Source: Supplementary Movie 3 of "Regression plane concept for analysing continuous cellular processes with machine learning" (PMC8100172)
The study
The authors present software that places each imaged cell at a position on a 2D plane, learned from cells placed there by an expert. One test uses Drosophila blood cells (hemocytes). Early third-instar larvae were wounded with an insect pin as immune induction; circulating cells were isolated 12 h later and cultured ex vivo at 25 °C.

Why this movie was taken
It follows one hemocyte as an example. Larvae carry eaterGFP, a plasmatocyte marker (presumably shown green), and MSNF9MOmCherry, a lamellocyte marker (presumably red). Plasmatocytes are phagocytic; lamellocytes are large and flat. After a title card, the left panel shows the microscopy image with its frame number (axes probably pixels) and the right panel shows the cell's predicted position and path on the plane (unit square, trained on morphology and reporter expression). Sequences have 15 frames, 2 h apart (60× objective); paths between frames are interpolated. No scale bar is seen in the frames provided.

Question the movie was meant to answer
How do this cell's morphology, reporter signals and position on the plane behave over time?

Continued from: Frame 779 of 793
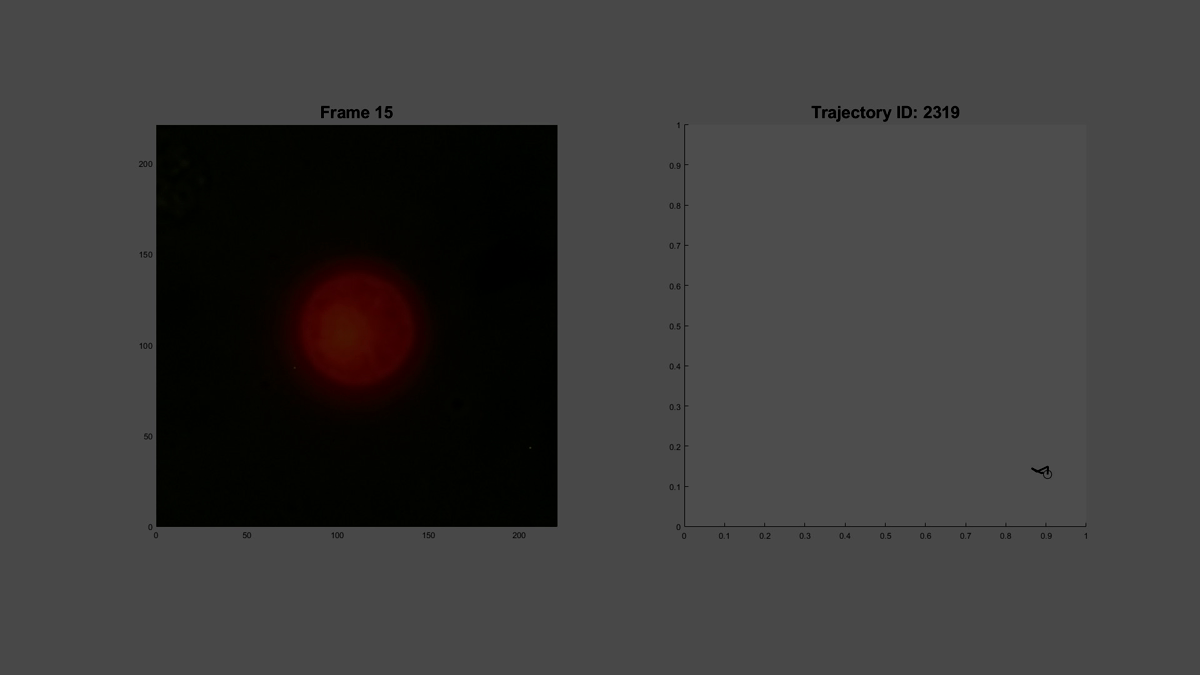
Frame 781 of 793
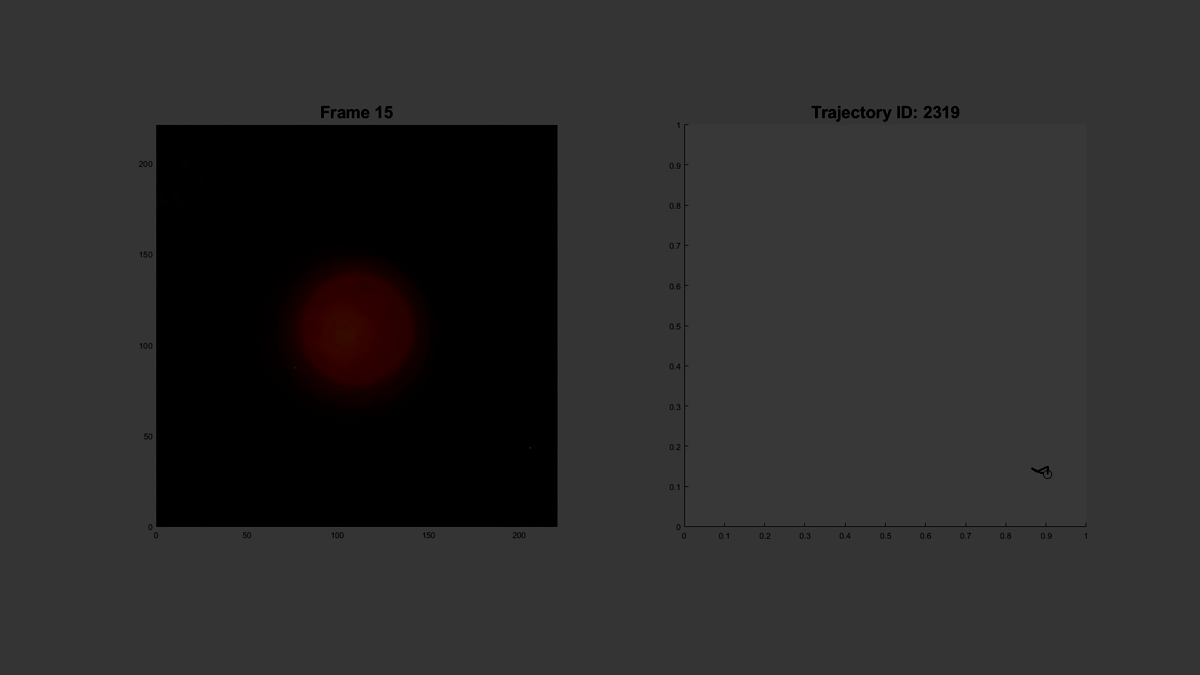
The hemocyte has not changed: Frame 15 is still fading out, and the cell, background and blank plot darken together. The GFP-positive nucleus and mCherry-poor compartments are becoming hard to separate from the cell body only because contrast is collapsing, so this is neither late GFP loss nor mixing of the cell's contents. The predicted position stays near 0.90, 0.13.

The held image does bear on whether flattening could have been missed. A weak mCherry glow surrounds the cell and might be mistaken for a thin lamellocyte skirt, but it falls away smoothly on every side, reaching only slightly farther on two, with no outer edge. It also became broader earlier in the series as the cell itself narrowed and rounded. That fits out-of-focus light from a bright, tall cell better than a spread lamella, supporting a compact final shape. A very thin lamella holding little mCherry could still be hidden, so a membrane or actin marker would be a better test.

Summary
Wounding can push Drosophila hemocytes from phagocytic plasmatocytes, or from related precursors, toward encapsulating lamellocytes. The opening card names this cell as a plasmatocyte becoming a type II lamellocyte. In this reporter pair eaterGFP is nuclear and reports past or present plasmatocyte gene activity, while MSNF9MOmCherry is cytoplasmic and reports a misshapen enhancer used in lamellocytes [PMC4945071]. Both lag behind their promoters because protein must be made and then lost.

At 0 h in the imaging series (Frame 1), the cell was compact and vacuolated, with a GFP-positive nucleus and no visible mCherry. mCherry crossed detection between 4 and 6 h (Frames 3–4), then rose roughly eightfold to 12 h (Frame 7), making the cell double-positive. This probably reflects new synthesis, driven by signals begun in the larva or by culture. The cell widened by about a fifth, was broadest near 10 h, and lost its dark rim, then narrowed and rounded by 18 h as mCherry brightened further. From 18 to 28 h (Frames 10–15) mCherry had no clear trend, though the display was partly saturated. Nuclear GFP persisted, and the cell never became a broad, flat sheet. A neighbour blebbed and lost its GFP by about 14 h. The final dimming is only the movie fading out.

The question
The movie answers clearly for this cell's reporters, shape and path. The lamellocyte reporter switched on by Frame 4 and became strong by Frame 7, while shape changed modestly: transient spreading and elongation, then rounding, ending slightly wider than at the start. The predicted position moved from about 0.14, 0.14 (Frame 1) to 0.77, 0.13 (Frame 7) and 0.90, 0.13 (Frame 15), fastest between Frames 6 and 7. The companion movies support reading the horizontal axis as progress of the mCherry switch and the vertical axis as separating compact type II from flat type I cells, since their type I example spreads first, rises to about 0.85, then moves sideways. Nuclear GFP contrast was no lower at the end than at the start, which fits type II cells keeping GFP in wasp-infected larvae [PMC4945071], although GFP is too stable to prove continued eater transcription. The movie shows a double-positive reporter state, not a tested, encapsulating lamellocyte.

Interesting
1. The reporter switch goes to completion with only transient spreading. Compactness may belong to this type II path in culture, or weak adhesion, missing larval signals or stress may limit spreading; type II cells on wasp eggs do spread [PMC4945071]. Confidence is high for the mismatch, low for its cause. Test: image actin and membrane on different substrates, with and without larval hemolymph, beyond 28 h.

2. The GFP-positive nucleus changes sides repeatedly, while mCherry fills the cell. The nucleus may move, or be carried by cell rotation. Confidence is high in the repositioning and in its nuclear identity, low in the cause. The strongly mCherry-positive cytoplasm shows no matching GFP signal, so bleed-through is unlikely to explain the later GFP. Test: take frequent z-stacks with a membrane or organelle marker that reveals rotation.

3. The neighbour blebs, then loses nearly all GFP between Frames 7 and 8 (12–14 h), leaving granular debris. This probably means membrane rupture after apoptosis or culture damage. Moderate confidence in death, low in mechanism. Test: image a viability dye and caspase reporter every few minutes, with cells from unwounded larvae as controls.

